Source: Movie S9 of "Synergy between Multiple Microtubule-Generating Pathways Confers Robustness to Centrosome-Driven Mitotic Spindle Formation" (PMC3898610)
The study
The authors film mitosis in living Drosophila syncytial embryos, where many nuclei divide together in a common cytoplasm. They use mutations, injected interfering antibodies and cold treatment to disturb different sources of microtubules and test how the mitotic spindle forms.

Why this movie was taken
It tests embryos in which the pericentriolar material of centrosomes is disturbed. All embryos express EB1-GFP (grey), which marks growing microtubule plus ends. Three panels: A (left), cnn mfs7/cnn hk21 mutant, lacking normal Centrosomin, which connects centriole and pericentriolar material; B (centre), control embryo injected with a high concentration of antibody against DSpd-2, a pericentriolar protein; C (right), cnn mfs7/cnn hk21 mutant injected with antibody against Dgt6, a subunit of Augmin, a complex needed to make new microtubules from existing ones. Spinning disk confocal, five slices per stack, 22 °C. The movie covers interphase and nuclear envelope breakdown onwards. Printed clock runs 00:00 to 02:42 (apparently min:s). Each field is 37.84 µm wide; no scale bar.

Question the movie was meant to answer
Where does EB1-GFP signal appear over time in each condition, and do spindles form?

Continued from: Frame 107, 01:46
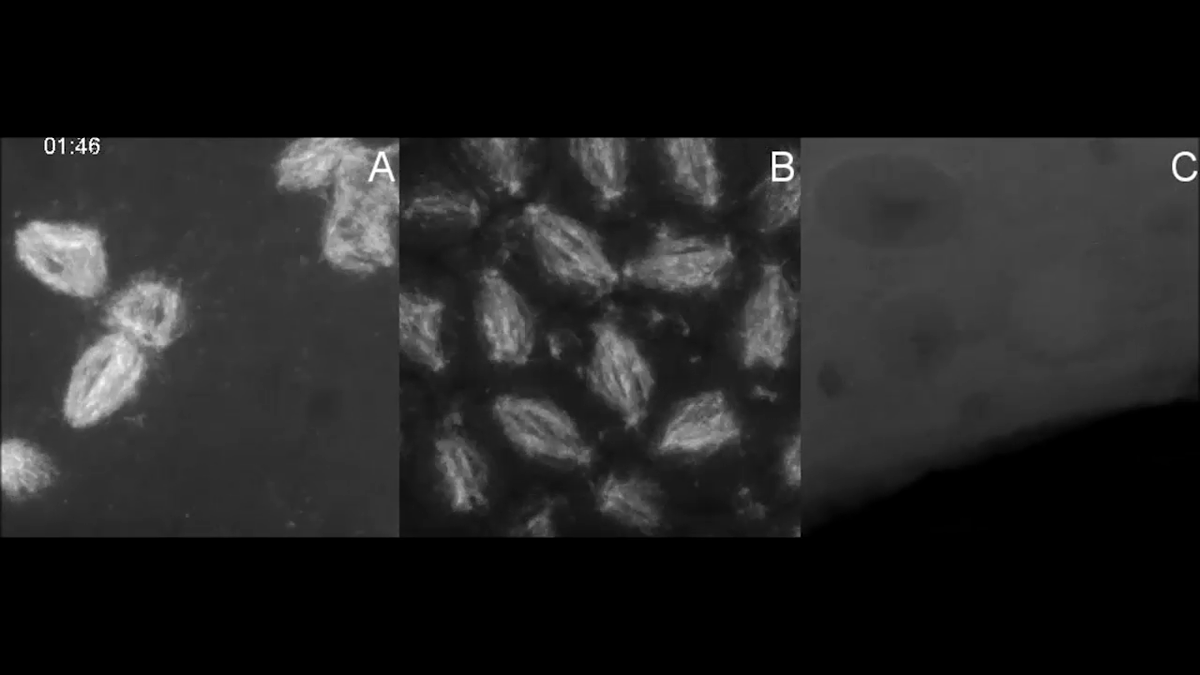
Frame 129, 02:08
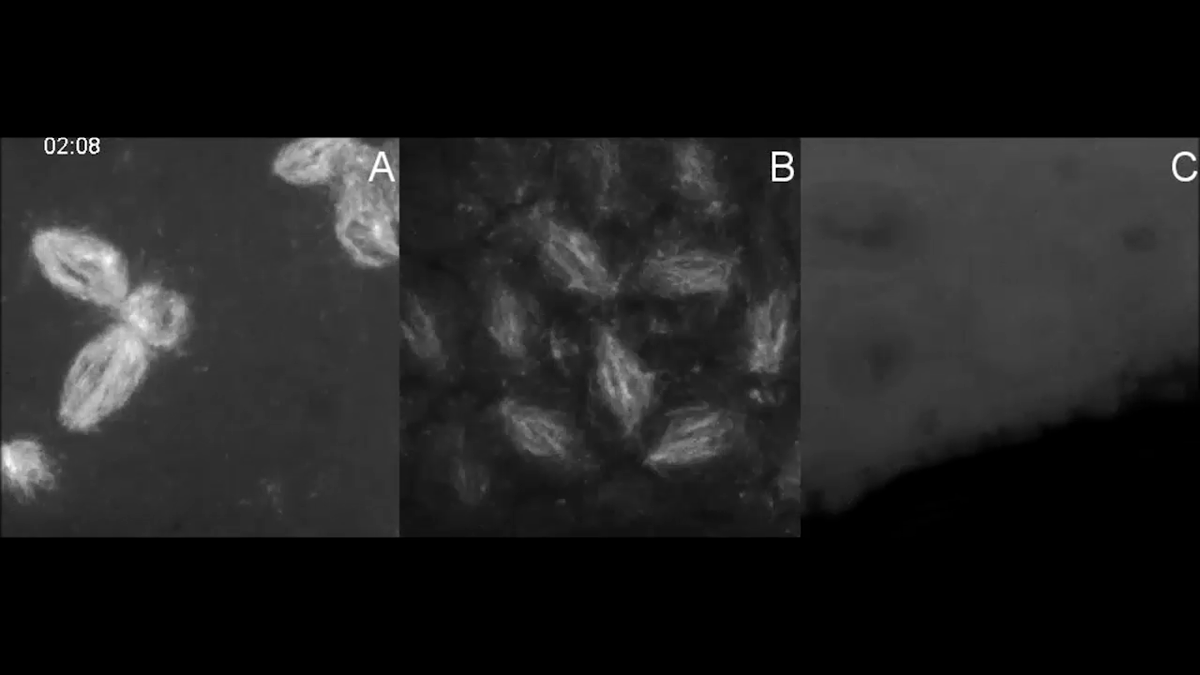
In the cnn mutant, the spindle-like arrays keep tapering, and neighbours are now joining at their ends. The array that lay apart from the touching pair lengthens by about 1 µm and narrows into a lens around a slit. Fine growing ends from the ring-shaped array extend into the gap, bridge it by about 01:56-02:00, and the lens tip then abuts the ring, where the lower lens already lies. The bridge keeps brightening until about 02:06. Motors and crosslinkers that focus poles are probably also binding microtubules of neighbouring arrays, since asters that would normally help space spindles are missing. The ring array stays round, either unorganised or a spindle seen end-on.

After anti-DSpd-2, most spindles hold their lens shapes until 02:04. Their sudden, uneven dimming by 02:08 is probably a focal shift, not disassembly.

With anti-Dgt6 in the cnn mutant, dark, probably chromatin patches persist and still gain no bundles. Two ovals and their patches soften at about 02:00-02:04 and are crisp again by 02:08, as the embryo edge also shifts, so this flicker is focal and not a change in the barrier. Other patches sit directly in cytoplasm-level EB1-GFP.

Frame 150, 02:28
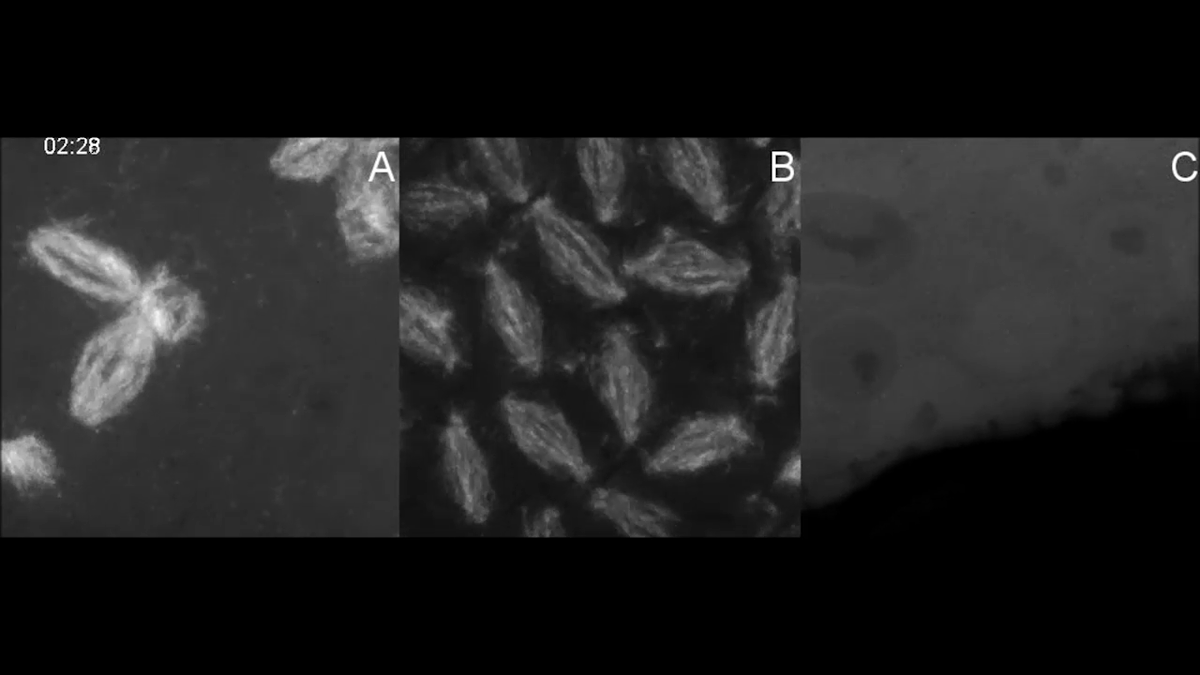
Spindles in the anti-DSpd-2 embryo are now mostly bipolar and still lengthening slowly. Full signal returns by 02:12 with the same spindles in place, confirming that the dimming was a focal shift. Nearly all are lens-shaped with two tapered ends, and between 02:12 and 02:28 most of those fully in view gain up to about 8% in length while growing ends continue to fill their fibres. Polymerisation and sliding therefore still slightly outweigh loss. A control embryo in the same study also shows slow lengthening of its formed spindles, so this is not in itself a sign of anaphase. One spindle keeps a broad, split end, and a few foci outside spindles persist, so pole gathering is efficient but incomplete.

In the cnn mutant, the upper lens narrows from about 5.6 to 4.7 µm and lengthens by about 1 µm around its slit, with fine growing ends splaying from its free tip. It and the lower lens stay joined to the ring array, so the three effectively share a pole. This junction has lasted about 30 s, favouring crosslinking over chance overlap.

With anti-Dgt6 in the cnn mutant, two darker ovals stay visible around their probable chromatin, while other patches have no darker surround. None gains bundles, so the lack of growth does not depend on whether an oval remains.

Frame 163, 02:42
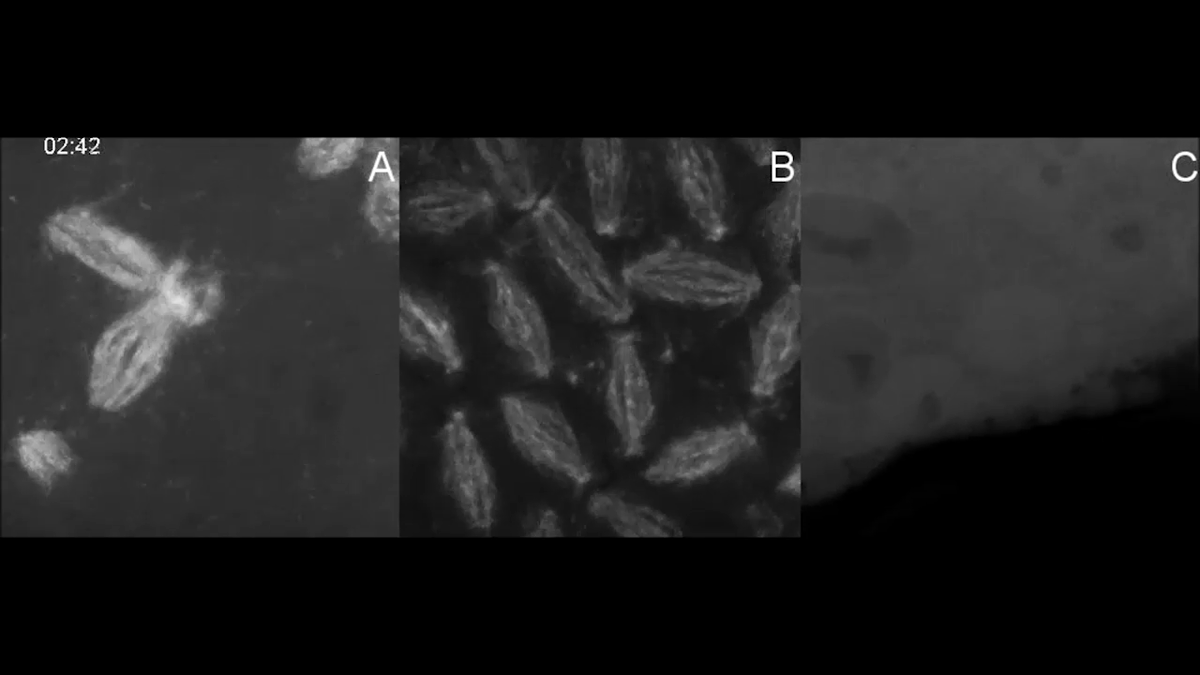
Spindles built without normal pericentriolar material are still refining their poles and lengthening, and no clear anaphase is visible before the movie ends. Without a chromosome marker, an early onset would be hard to see. After anti-DSpd-2, a central spindle narrows its blunt end, and its neighbour draws in most of a projecting corner and becomes a longer lens by about 02:36. Spindles are now about 5-15% longer than at 02:12. Motors are probably still gathering stray fibres and sliding them apart. A few foci remain outside spindles.

In the cnn mutant, the two lenses and ring array drift as one unit, along with the separate array nearby, so this is probably bulk movement. Their junction holds and is the brightest site, as expected where fibres from several arrays converge. The lower lens resolves into several parallel bundles, but its free end stays blunt and the upper lens's free tip stays splayed, so outer poles focus poorly.

With anti-Dgt6 in the cnn mutant, chromatin-like patches persist without bundles, two inside darker ovals and others directly in cytoplasm-level EB1-GFP. One of these has lacked a clear surround for roughly 80 s. Spindle formation is clearly absent even where EB1-GFP is no longer excluded, which supports a need for Augmin when centrosomes are defective.

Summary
Normally, centrosomes with pericentriolar material supply most spindle microtubules, while chromatin-driven nucleation and Augmin-dependent branching add more. EB1-GFP marks the growing plus ends. In the cnn mutant, growth lines the nuclear rim at 00:00, then turns inward nucleus by nucleus (about 00:14–00:44), building dense meshes without obvious paired asters. From about 01:10 bundles align and taper, probably sorted by motors and crosslinkers. By 02:42 elongated, lens-shaped spindles are present, but their outer ends are blunt or splayed and two lenses share a junction with a ring-shaped array. After anti-DSpd-2, scattered foci cluster against nuclei by 00:22 and act as poles of angular, often multipolar arrays at 00:44. Most become tapered, nearly bipolar spindles from 01:46 and keep lengthening slowly to 02:42. In the cnn mutant with anti-Dgt6, comets almost vanish by about 01:10, and several nuclei stop excluding EB1-GFP (about 00:44–01:24), leaving chromatin-like patches that gain no bundles through 02:42. No clear anaphase is seen, though chromosomes are unmarked. The spindles therefore assemble by more than one route, and self-organisation can partly replace normal centrosomes, apparently only with Augmin.

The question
The movie largely answers it. EB1-GFP appears first at the nuclear rim, then inside, in the cnn mutant (00:00, 00:44), and spindle-like arrays form with imperfect poles (01:46, 02:42). After anti-DSpd-2, it starts at many foci (00:00), moves into multipolar arrays (00:44), and ends in mostly bipolar spindles (02:42). With anti-Dgt6 in the cnn mutant, only faint rims and comets appear, and no spindle forms (00:00–02:42). Delay alone explains this poorly: one patch stays bare for about 40 s and another for about 80 s after EB1-GFP exclusion is lost, whereas advanced cnn nuclei went from first patches to a mesh in about 20 s. Another movie of the study shows that anti-Dgt6 with centrosomal asters still allows sparse bipolar spindles, so it is the combination that blocks assembly. Limits remain: focus and the embryo edge shift, some nuclei keep a darker outline, and no cnn embryo with control antibody is shown.

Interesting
1. Neighbouring cnn arrays join at a bright shared junction from about 01:56–02:00 to 02:42, and a second pair at the edge of the field is also joined. Missing asters may let pole-focusing motors link spindles. Contact is fairly certain, crosslinking moderately so; the ring could be an end-on spindle. Test with deeper stacks, centriole and chromosome markers, and Ncd or Asp inhibition.

2. After anti-DSpd-2, many foci become poles, and extra corners are later lost, while a few foci outside spindles build nothing. Proximity to chromatin may select productive foci. Confidence is moderate for the pattern, low for the mechanism. Label centrioles, Cnn and γ-tubulin, and perturb dynein or Ran-GTP.

3. In the cnn mutant with anti-Dgt6, darker ovals still surround some chromatin-like patches at 02:42, while other patches have none and one nucleus-sized area is about a tenth brighter than cytoplasm. The ovals could be unbroken envelopes or persisting membrane layers, which outline the former nuclear volume during division in fly spermatocytes (PMC4042853). None of these states yields bundles. I am unsure which are fully open. Inject fluorescent dextran and tubulin, with lamin, membrane and histone markers, to separate a cell-cycle delay from failed nucleation.

